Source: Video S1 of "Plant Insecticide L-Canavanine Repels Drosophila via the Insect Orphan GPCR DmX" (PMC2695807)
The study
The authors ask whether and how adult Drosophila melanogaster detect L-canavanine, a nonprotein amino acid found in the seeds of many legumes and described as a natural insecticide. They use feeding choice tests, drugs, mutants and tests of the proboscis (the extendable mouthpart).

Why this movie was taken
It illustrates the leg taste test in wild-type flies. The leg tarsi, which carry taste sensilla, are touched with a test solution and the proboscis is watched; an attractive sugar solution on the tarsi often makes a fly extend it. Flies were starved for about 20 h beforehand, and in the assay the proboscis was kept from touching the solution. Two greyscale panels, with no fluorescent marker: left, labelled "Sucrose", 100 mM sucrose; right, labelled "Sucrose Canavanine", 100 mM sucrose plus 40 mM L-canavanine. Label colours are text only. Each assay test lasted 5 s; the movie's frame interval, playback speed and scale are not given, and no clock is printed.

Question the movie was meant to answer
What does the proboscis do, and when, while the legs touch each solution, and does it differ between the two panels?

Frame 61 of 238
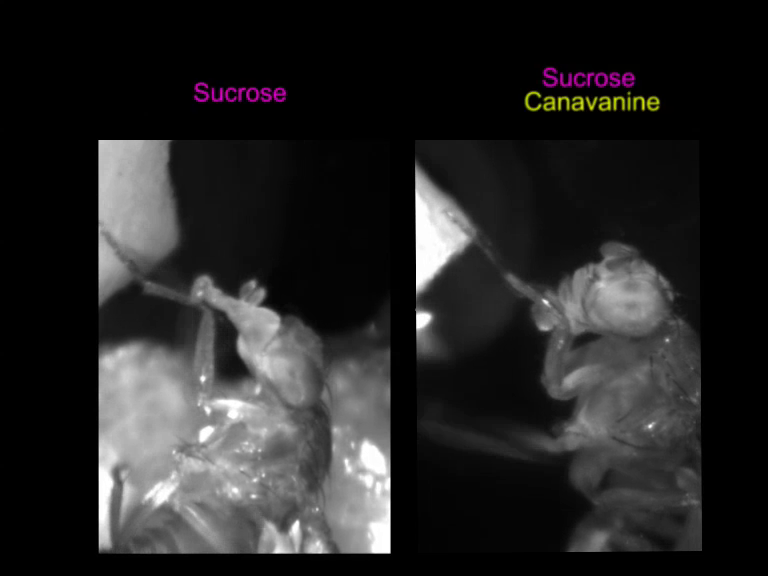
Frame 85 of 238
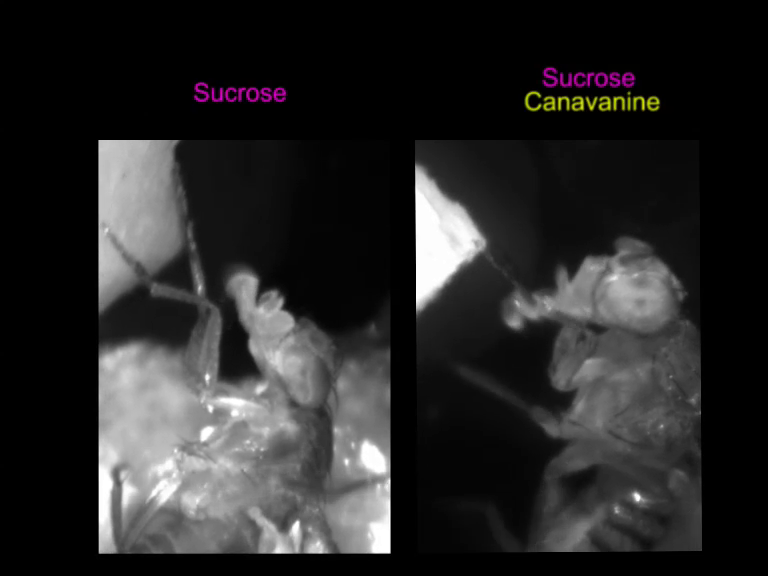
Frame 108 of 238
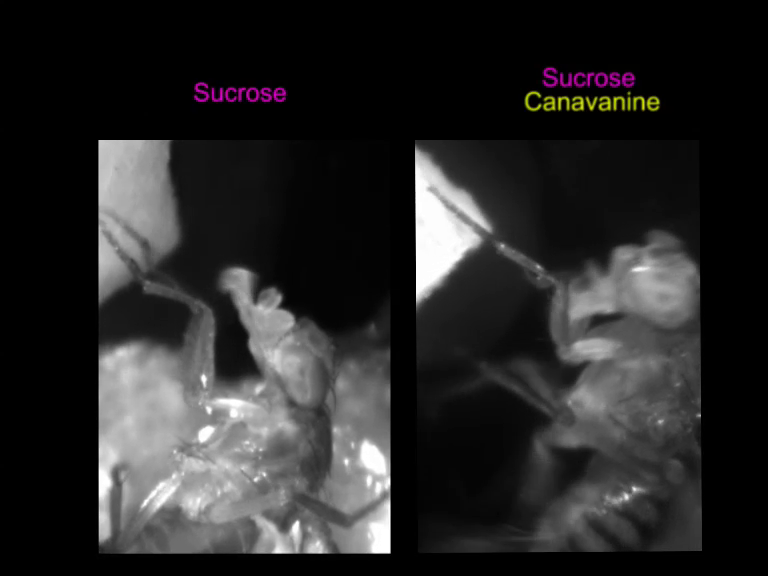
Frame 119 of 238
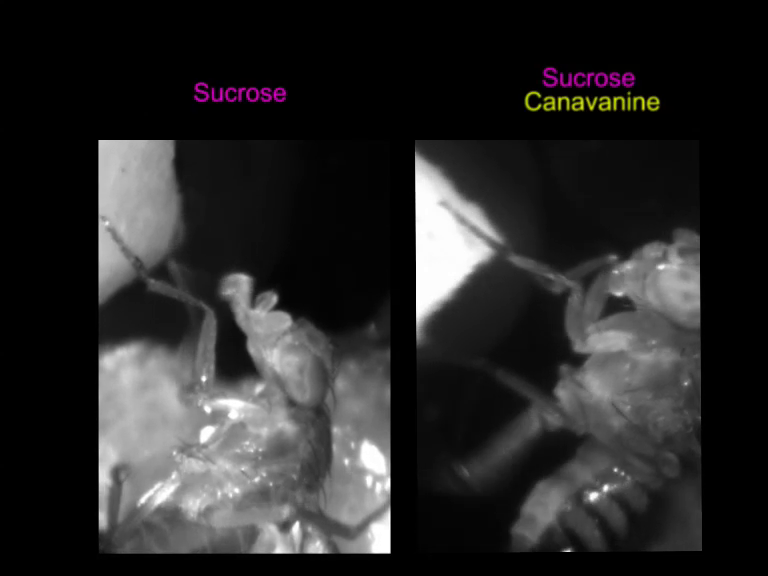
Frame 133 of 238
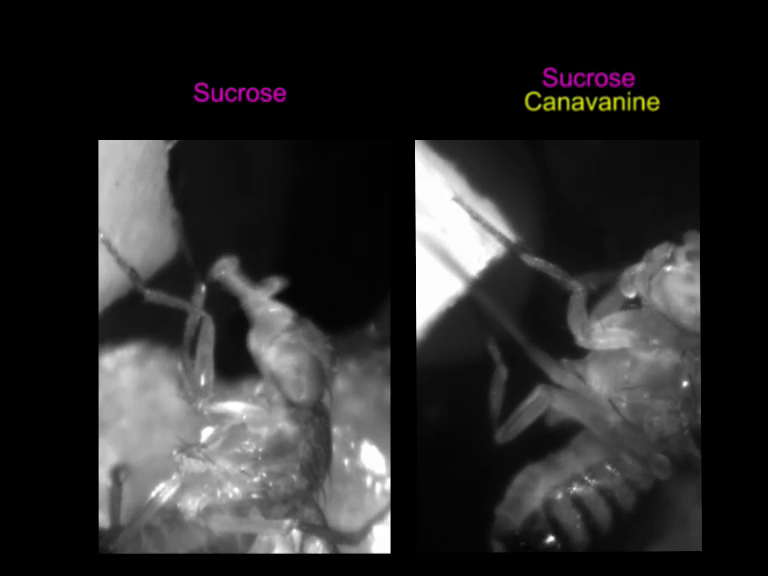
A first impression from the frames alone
The mixture permits full extension first, then folding follows as more of the tarsus touches. Frames: mouthparts emerge soon after the first convincing tarsal contact (53 to 58). The proboscis is fully out at about 89 to 97 while only a thin leg reaches the stimulus edge. It folds by about 112 after the near tarsus is laid across the stimulus at about 100. Inference: the deterrent may act late, because bitter input builds slowly or because more proximal tarsal bristles detect it while tip bristles carry sugar drive. A simple block of the reflex would not give extension followed by rejection.

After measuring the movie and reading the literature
Fly extends, then retracts mouthpart on canavanine-laced sugar
One filmed fly whose legs touch sugar laced with the plant toxin canavanine sticks out its mouthpart and then pulls it back, as the source paper reports for most flies; the film cannot show that a larger leg contact caused the pull-back.

A starved fly touching sugar with its feet usually puts out its proboscis and keeps it out. The first reader noticed that on sugar plus canavanine it comes out fully and then folds, and suggested that folding follows larger foot contact, so that bitter input builds slowly or is read by bristles higher on the foot.

No test of that cause is possible here: the films hold one canavanine fly and one such event. The sequence itself is real (1 of 1). A foreleg reaches the card at about frame 50-53, reach peaks at 87, and the proboscis is visibly folded by 112. Projected overlap of a tarsus also jumps, from nothing at 65-96 to 70-84 pixels at 101-111.

The link is weak. A leg already overlaps the card at about 52-64, before the main extension, though less by the automated measure. The head pulls back from 97-98, as the near leg is being placed. The card is being moved, and blended frames blur one- or two-frame orderings.

The companion film's canavanine panel is the same clip. Its caffeine fly extends, then retracts between about 130 and 157 with foot tips at the card edge and no visible contact step at that time; against my reading, a second foreleg did arrive shortly before. The sucrose fly has a foreleg on the paper throughout and re-extends after all of about seven partial retractions. Two of those seven coincide with a second leg being placed, which hints that leg and mouthpart movements may be coupled even without canavanine.

The source paper reports the core finding in many flies: extension is not significantly changed, and retraction follows in about 78% of extenders against 25% on sucrose. It needs DmXR in Gr66a neurons, by mutant, knockdown, rescue and ablation, with extension preserved. The authors call retraction a slow response and suggest G-protein signalling; a later paper adds Gαo. So the late-deterrent idea is published, although none of the figures or passages I examined plots latency or contact.

The foot-position idea was not found in print, within the searches used, but has little support. The paper's images appear to place sugar and bitter neurons together near the foot tip. Sweet neurons in the last foot segment are known to start feeding, so position effects are possible in principle.

My judgement, at about 75%: the published premature-retraction phenotype, with incidental or coupled leg placement. Which neurons acted in this fly is inferred, not seen.

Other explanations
1. Contact area or proximal bristles trigger canavanine rejection, about 10%. For: overlap jumps from 0 to 70-84 px at 98-102 and folding completes 10-20 frames later. Against: a tarsus overlaps the card before extension; withdrawal starts with placement; Figure S5 shows Gr5a and Gr66a neurons in what I read as the distal claw-bearing segment, so a tip without bitter neurons is not expected.
2. Motor coupling: leg lay-down, head pull-back and proboscis folding are one movement, about 10% as main cause. For: head and leg move together at 97-101; abdomen and hind legs swing at about 107-122; 2 of about 7 sucrose partial retractions coincide with second-leg placement. Against: about 5 of 7 sucrose retractions had no obvious new placement in the frames viewed, and coupling does not explain the mutant data. It can coexist with the best explanation.
3. Ordinary termination or weakened sugar contact as the thin leg fades at 93-97 and the card is pulled back, about 5%. For: 25% of sucrose flies also retract. Against: projected contact returns at 99-101 and folding lasts to 238.
4. Splice or display artefact, under 1%: motion is continuous.

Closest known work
Nearest: PMC2695807 (source, opened): same clip, same extension-then-retraction, same slow-deterrent idea. Left as new: only the untested contact-area or bristle-position detail.
PMC3646046 (opened, passages): Gαo needed in Gr66a neurons for the same premature retraction, same solutions; says retraction is almost immediate; no contact geometry.
PMC2695558 (opened): primer summarising the same result.
PMC4660205 (opened, passages): GR8a/GR66a/GR98b detect canavanine in labellar sensilla; no timed leg contact in passages read.
PMC4762887 (opened, passages): fifth-segment sweet neurons drive feeding initiation; position-dependent roles for sugar, not bitter.
PMC3913880 (opened, passages): in bees, bitter on the opposite foreleg after sucrose does not cause retraction; different species and no mixture.
PMC4658422 (opened, only a reference-list match; not usable).

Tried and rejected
First streak detector contaminated by the panel border and discarded. The revised one finds the plain streak at 101-135 but misses the edge-hugging leg at 50-58. Canavanine reach after about 118 and S2 frames 85, 133 and 163-167 jump from occlusion or template slips; not used. Sucrose reach tracker latched onto background below about 126 px (frames 1-15, 39-52, 77-85, 110-121), so it gives no depth for those retractions. S2 canavanine panel tested as a replicate and found to be the same clip. Caffeine overlap not measurable because the card saturates. Searches for contact area or tarsal segment as a determinant of retraction found no match in open-access titles and abstracts.

